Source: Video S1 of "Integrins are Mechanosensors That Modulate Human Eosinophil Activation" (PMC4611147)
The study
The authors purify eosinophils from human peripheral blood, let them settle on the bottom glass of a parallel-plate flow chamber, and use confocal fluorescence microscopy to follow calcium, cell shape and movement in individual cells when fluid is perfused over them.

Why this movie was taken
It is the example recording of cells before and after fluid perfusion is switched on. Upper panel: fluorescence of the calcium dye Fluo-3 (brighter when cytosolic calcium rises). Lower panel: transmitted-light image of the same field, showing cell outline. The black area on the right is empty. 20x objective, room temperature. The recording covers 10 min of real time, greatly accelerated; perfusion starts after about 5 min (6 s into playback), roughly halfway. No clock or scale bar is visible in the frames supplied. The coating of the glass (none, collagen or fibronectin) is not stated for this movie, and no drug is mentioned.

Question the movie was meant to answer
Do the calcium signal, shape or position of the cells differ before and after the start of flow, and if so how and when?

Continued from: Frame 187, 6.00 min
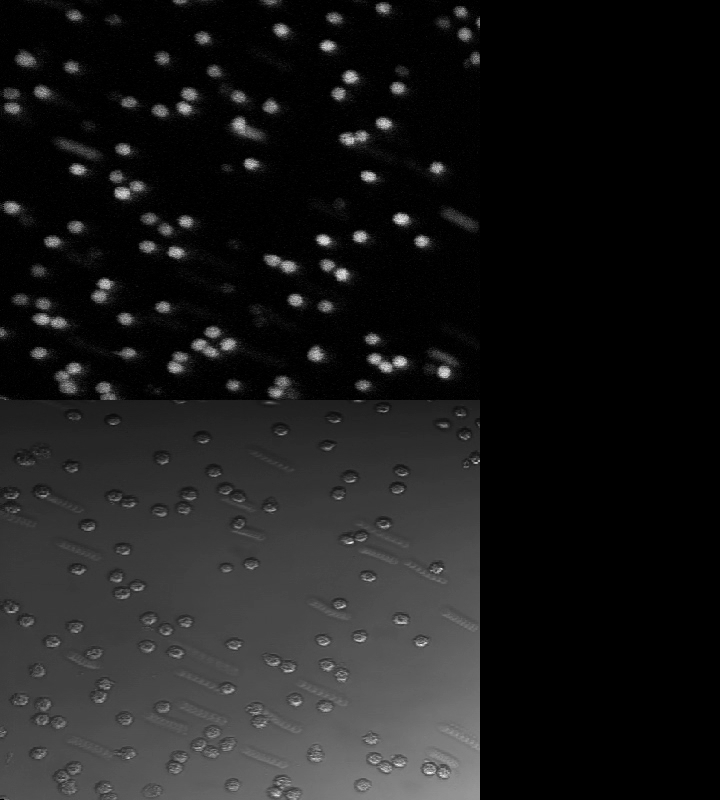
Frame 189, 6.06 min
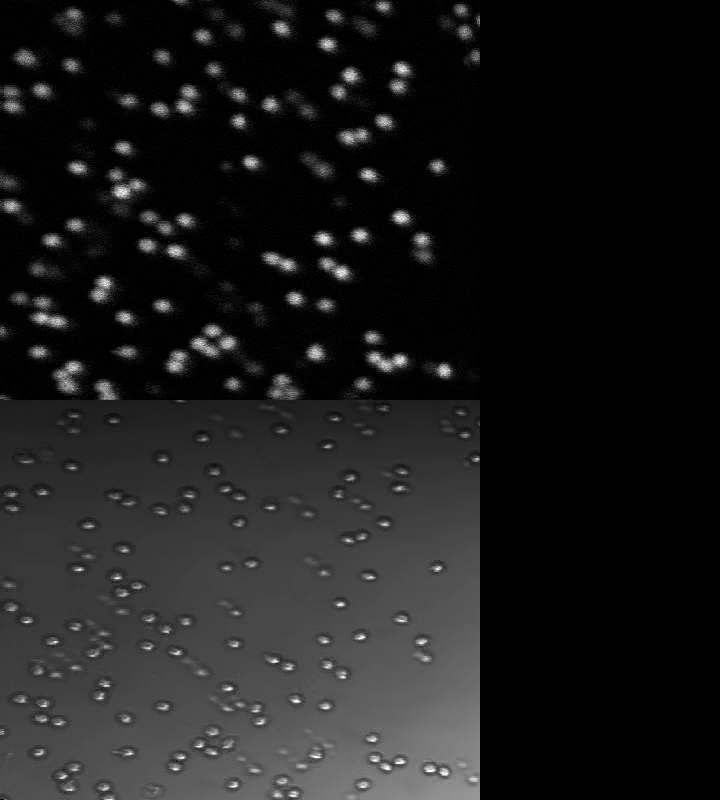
The eosinophils hold their calcium high through another change in drag, and recruitment is down to single cells. Passing cells still draw long streaks at first, then break up into short doublets or strings of outlines as flow slows, again about 6 s after the last slowing. Each string is probably one moving cell captured more than once, not touching cells. Nearly every attached responder stays bright, so sustained calcium still does not follow these regular drag pulses.

One resident at the upper right, dim beside a bright neighbour, switches to high Fluo-3 within about 2 s. A delayed but abrupt response fits a cell-specific threshold for calcium release, rather than a gradual rise set by drag. About a dozen other attached cells remain dim.

The responders' larger, softer spots accompany glossier outlines, so they reflect defocus rather than spreading. The pointed lower-left cell keeps its extension, and no resident clearly crawls.

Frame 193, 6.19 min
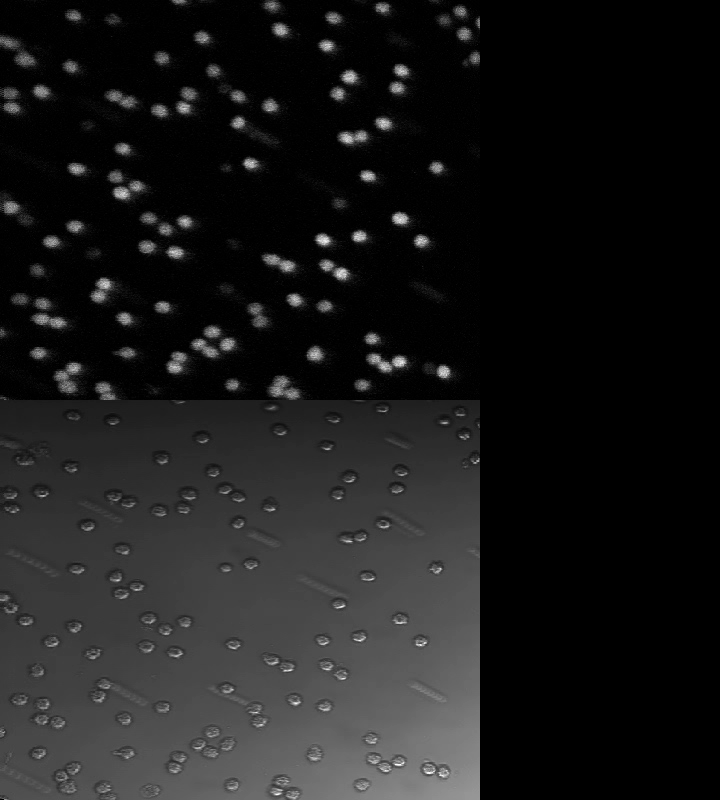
The eosinophils sustain their calcium response through more swings in drag, and the last recruits include cells touching others. In a touching pair right of the lower centre, one member brightens over about 2 to 4 s, and its partner follows a few seconds later. In the upper-left pair, a dim member switches to high Fluo-3 within about 2 s beside an already bright partner. Local signalling, through contact or a released mediator, could explain this order, but so could independent delays: a dim cell at the lower right still touches a bright one. The first pair's slower, moderate rise suggests that late responders may mobilise calcium more weakly.

Most attached responders show no clear recovery, so release or entry probably still offsets pumping. Roughly ten attached cells remain dim. Fewer cells now stream past, perhaps because the loose upstream population is being depleted. Residents hold position; their flatter, grainier look appears across the field, so focus explains it better than spreading.

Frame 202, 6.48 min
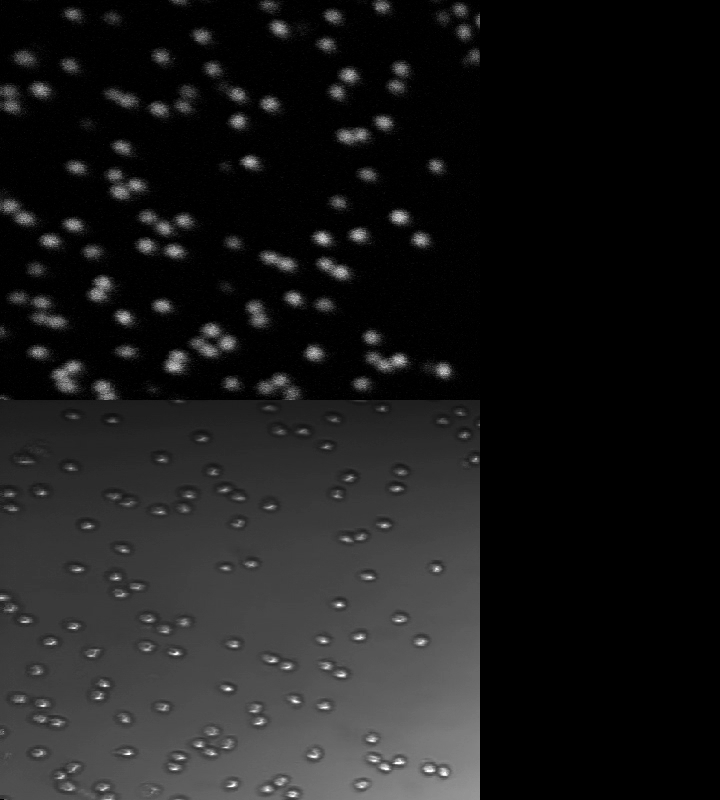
The eosinophils reach near-complete recruitment as several former non-responders finally raise calcium, so many of them were slow rather than incapable. Within the first 4 s or so, one resident near the left edge and another right of centre go from dim to bright Fluo-3. A third, left of centre, rises more gradually over several seconds to a moderate level, and one near the centre follows at about 6.45 min, more than a minute after flow began. These weaker rises fit smaller or slower calcium release in late cells, though a slowly accumulating soluble trigger is also possible. About half a dozen attached cells stay dim.

Adhesion itself can change without a calcium rise. By 6.32 min a passing cell lodges beside a bright resident near the top and holds there, still dim.

Most earlier responders stay bright, with no clear recovery; their late softening accompanies field-wide defocus. Passers dwindle to single streaks, the last at about 6.45 min, which may mean that the loose cells upstream are nearly used up rather than that flow has stopped. One cell in the lower-edge cluster shifts by most of a diameter within about 4 s, probably pushed rather than crawling.

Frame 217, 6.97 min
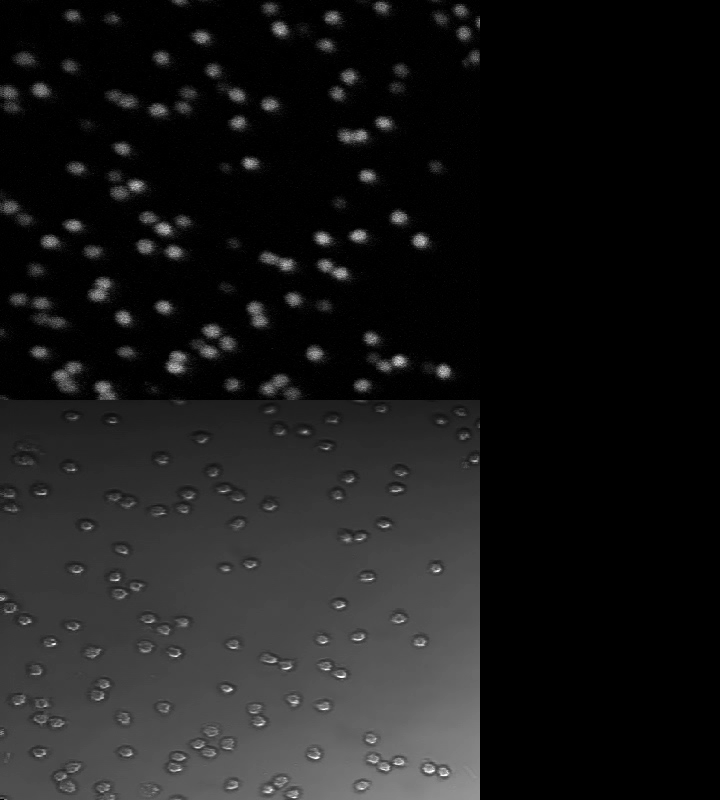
Individual eosinophils now begin to recover from the calcium response while flow continues. Ten to fifteen attached cells lose much of their Fluo-3 signal, including one near the centre, two near the right side, a neighbouring pair at the upper right and single members of several groups. Their neighbours stay bright, and outlines end sharper than before, so neither defocus nor uniform bleaching explains the loss.

The falls are staggered and mostly gradual, taking about 10 s or more compared with the 2 to 4 s rises. This fits calcium pumps slowly overtaking release and entry, probably as stores deplete or channels close. Several of these cells were only moderately bright beforehand, so weaker responses may end sooner.

Passing streaks at about 6.52 to 6.55 and 6.81 min show that flow is still running, so recovering cells need not wait for drag to stop. They remain attached, so losing high calcium does not immediately release adhesion. Shape change may be starting: by 6.97 min the uppermost cell of the lower-centre cluster and one above the centre look paler and slightly broader than compact neighbours in the same focus. No resident clearly crawls.

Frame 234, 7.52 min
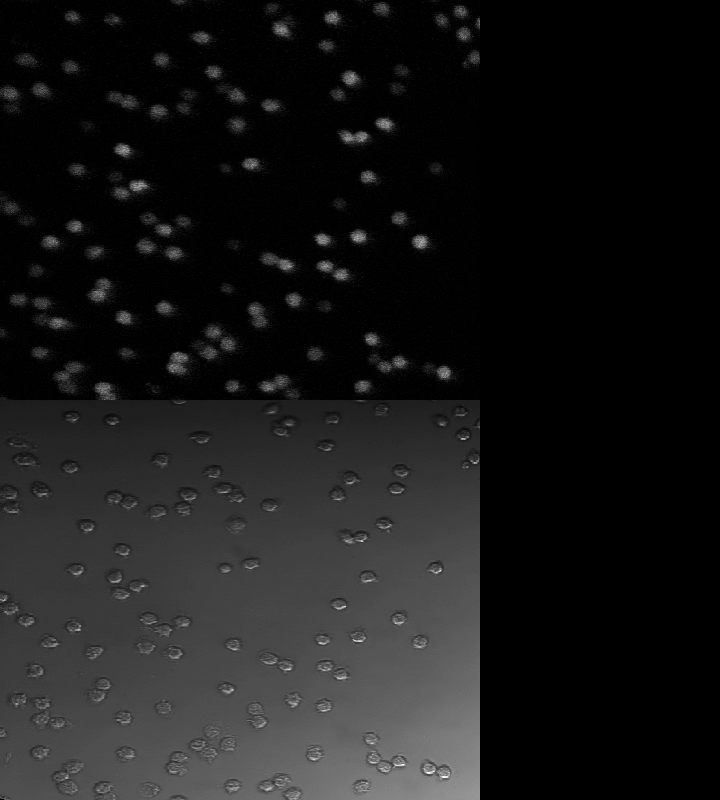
The eosinophils are moving from the calcium rise into recovery, and shape change becomes plain in several of them. Fluo-3 falls slowly and unevenly in many residents. At least two cells reverse: one left of the upper centre dims for about 20 s, then brightens again by 7.52 min, and one in the lower-left group re-brightens by 7.23 min. Such second rises suggest that release or entry can restart after partial clearance, though calcium oscillation is not yet established.

Responders above the centre and in the lower-centre cluster flatten steadily from about 7.0 to 7.1 min into broad, faint, granular discs. By about 7.2 to 7.3 min a cell in the pair beside that cluster pushes out a thin sheet, and the cluster's lowest member begins to protrude. Compact neighbours in the same focus keep their rims, so this is probably real actin-driven spreading, nearly 1.5 min after the first calcium rises. The grainier outlines across the whole field by 7.52 min partly reflect focus.

Near the top, the dim cell that had lodged beside a bright neighbour is not crawling. It swings toward that neighbour and back again, by up to about a diameter, roughly every 6 s. This looks like a loosely tethered cell rocked by pulses of flow, so flow is still acting and adhesion can be partial.

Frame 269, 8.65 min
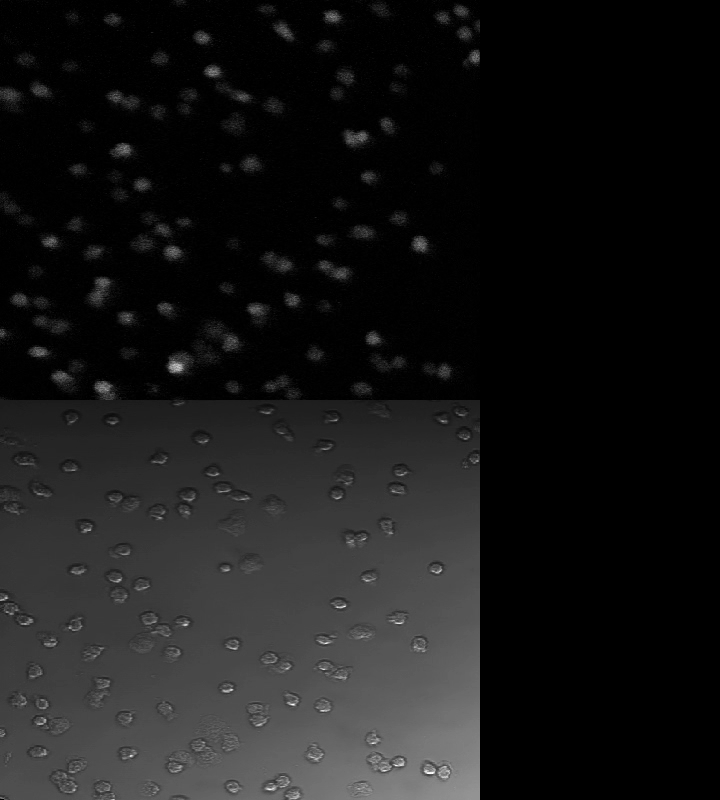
The eosinophils now follow the earlier calcium response with widespread spreading. The first spreader, above the centre, widens into an irregular sheet, the lower-centre cluster flattens further, and altogether roughly ten cells become broad, faint, granular discs. One left of centre and one right of centre join by about 8.1 to 8.3 min, as do others near the upper centre. Compact neighbours keep sharp rims, so focus cannot explain this. Actin-driven protrusion with new adhesions probably flattens the cells; others lengthen or become pointed. In later work, blocking the actin nucleator Arp2/3 reduced such flattening but left the calcium spike intact (PMC7829934).

Several isolated cells that stayed dim remain small and round, while the clear spreaders are mainly former responders. Calcium may therefore license spreading, although this is only a correlation.

Fluo-3 keeps falling widely, and by 8.65 min the typical cell is back near its still-fluid level. In flattened cells, thinning dilutes the signal, but compact cells dim too, so calcium recovery probably contributes. Two cells run against the trend. One at the lower left flares at about 7.97 min and fades again. A compact cell beside a spreading partner left of the lower centre brightens by 8.06 min and stays bright, suggesting a renewed calcium rise, though overlap could add signal.

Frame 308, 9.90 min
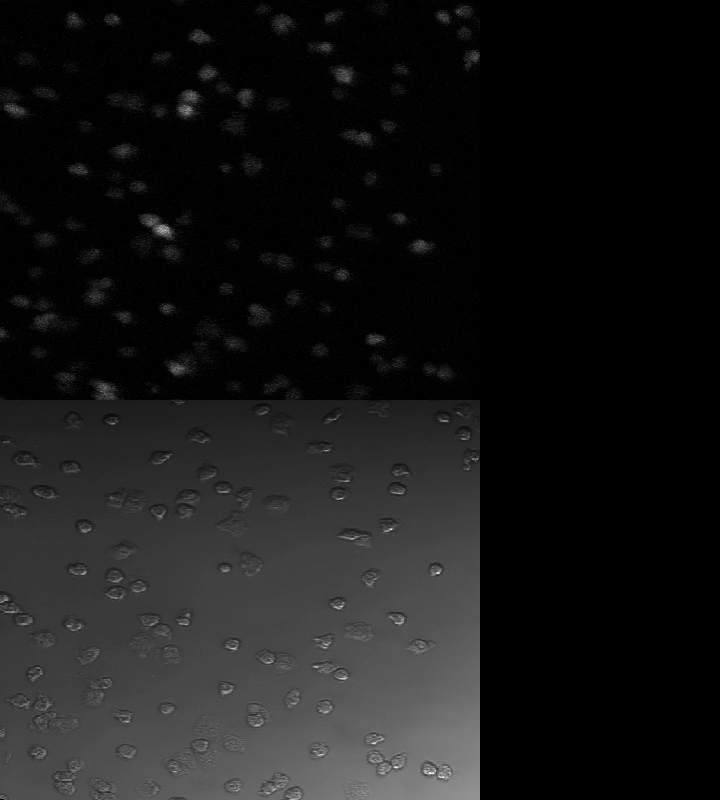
The eosinophils now combine continued spreading with renewed, scattered calcium signals while the overall Fluo-3 level keeps falling. About ten cells flare at different times. In a pair left of the upper centre one member brightens at about 8.8 min, and single cells follow at the left near 9.0 min, at the left edge, at the lower left and toward the upper right by about 9.5 min. Touching partners respond in sequence rather than together: left of centre one cell brightens at about 9.75 min and its neighbour some 8 s later, and in the upper pair the second member rises at about 9.7 min before the first rises again. This strengthens the case for repeated release and reuptake in some cells; contact or released mediators could link partners, as could chance. Passing streaks near 8.84 and 9.5 min show flow had not ended, but these asynchronous rises need not follow drag.

More former responders flatten into broad, granular discs, including cells at the upper left, left and right of centre and near the top. Others lengthen and become pointed, probably through actin-driven polarisation, yet most stay near their places: net migration lags shape change. Several dim cells remain round, so activation is still uneven.

The typical Fluo-3 signal ends about a third below the still-fluid level. Thinning, dye loss or bleaching must therefore contribute, since resting calcium alone would not undershoot so far.

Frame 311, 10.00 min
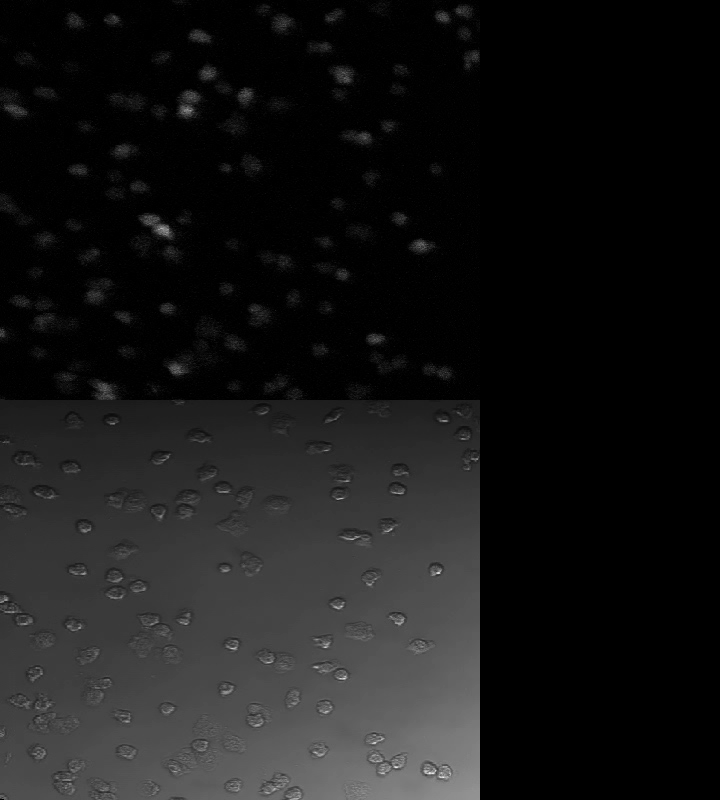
The eosinophils do not visibly change state over these last 6 s. The touching pair left of centre keeps high Fluo-3, so their renewed calcium rise lasts at least several seconds, with release or entry probably still matching the pumps. The upper-centre pair also stays raised, and no other cell clearly flares. Flattened and pointed cells keep their shapes and places, as expected for actin-driven spreading that takes tens of seconds to minutes. No passing cells appear, so present drag cannot be judged.

The recording thus ends with a population unlike its quiescent baseline. Loose cells moved at flow onset, staggered calcium rises began about 33 s later, and spreading appeared after roughly another 1.5 min, with little net migration. That order fits calcium helping to drive shape change but does not prove it. Without a parallel no-flow recording or a calcium block, longer time on glass or a soluble factor could also contribute.

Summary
Eosinophils must hold onto a surface against drag and switch from round, resting cells to flattened, motile ones; calcium is one signal that can drive this switch. For about 5 min in still fluid, Fluo-3 stayed low in nearly all cells and most remained compact, although one cell crawled and one brightened modestly. Flow displaced the first loosely held cells, including the crawler, at about 5.06 min, and others streamed past from about 5.2 min, while most residents held on. Calcium rises began at about 5.61 min, each within 2 to 4 s. They reached half of the residents by 5.77 min, about 85% by 6.00 min and more than nine in ten by 6.48 min, with typical Fluo-3 four to five times its still-fluid level near the peak. Later work attributes such rises to internal stores (PMC7829934); a contribution from calcium entry is possible but untested here. Fluo-3 began falling unevenly by 6.97 min, probably as pumping overtook release, and was back near the starting level by 8.65 min. From about 7.0 to 7.3 min, cells began to flatten or push out thin sheets, presumably through actin remodelling. By 10.00 min many had changed shape, about ten had shown renewed calcium signals, and a minority remained round.

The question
Yes for calcium and shape; only weakly for position. Comparing 0.00 and 5.58 min with 5.94 and 6.48 min shows that calcium rises in most attached cells only after flow starts, with a lag of about 33 s to the first rise. Spreading comes later, from about 7.0 to 7.3 min, and is plain at 10.00 min. Flow swept loose cells along at once and removed a few residents, but the remaining cells migrated little. The movie answers timing clearly and cause only partly: it has no parallel no-flow recording, so time on glass, a soluble factor or released mediators remain possible, and a faint fluorescent haze at flow onset hints that the medium changed too. Flattening also dilutes Fluo-3, and the final level falls below the starting one, which complicates the late decline.

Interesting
First, each cell switches calcium on abruptly after a variable delay, and the signal persists while flow pulses about every 6 s. This suggests a build-up to a threshold rather than direct tracking of drag. In later work, ryanodine nearly doubled the delay to the peak (PMC7829934). Confidence is moderate. Vary shear at constant fluid exchange, compare pulsed with steady flow, change viscosity, and remove external calcium or block store release.

Second, about half a dozen cells that stayed dim did not flatten by 10.00 min, and the isolated ones are still small and round, while the clear spreaders are mainly former responders. Calcium may license spreading, but some responders also stayed round, so it is not sufficient. Against a strict requirement, blocking ryanodine receptors or the calcium store pump did not reduce flattening in later work, whereas an Arp2/3 inhibitor did (PMC7829934). Confidence is moderate to low. Chelate cytosolic calcium and score spreading cell by cell, using a ratiometric dye.

Third, late calcium signals return asynchronously in about ten cells, including two touching pairs whose partners rise within seconds of each other after 9.7 min. Partners may signal through contact or mediators such as ATP, or coincide by chance. Confidence is low. Test with isolated versus paired cells, apyrase or receptor blockers, and randomised onset times.

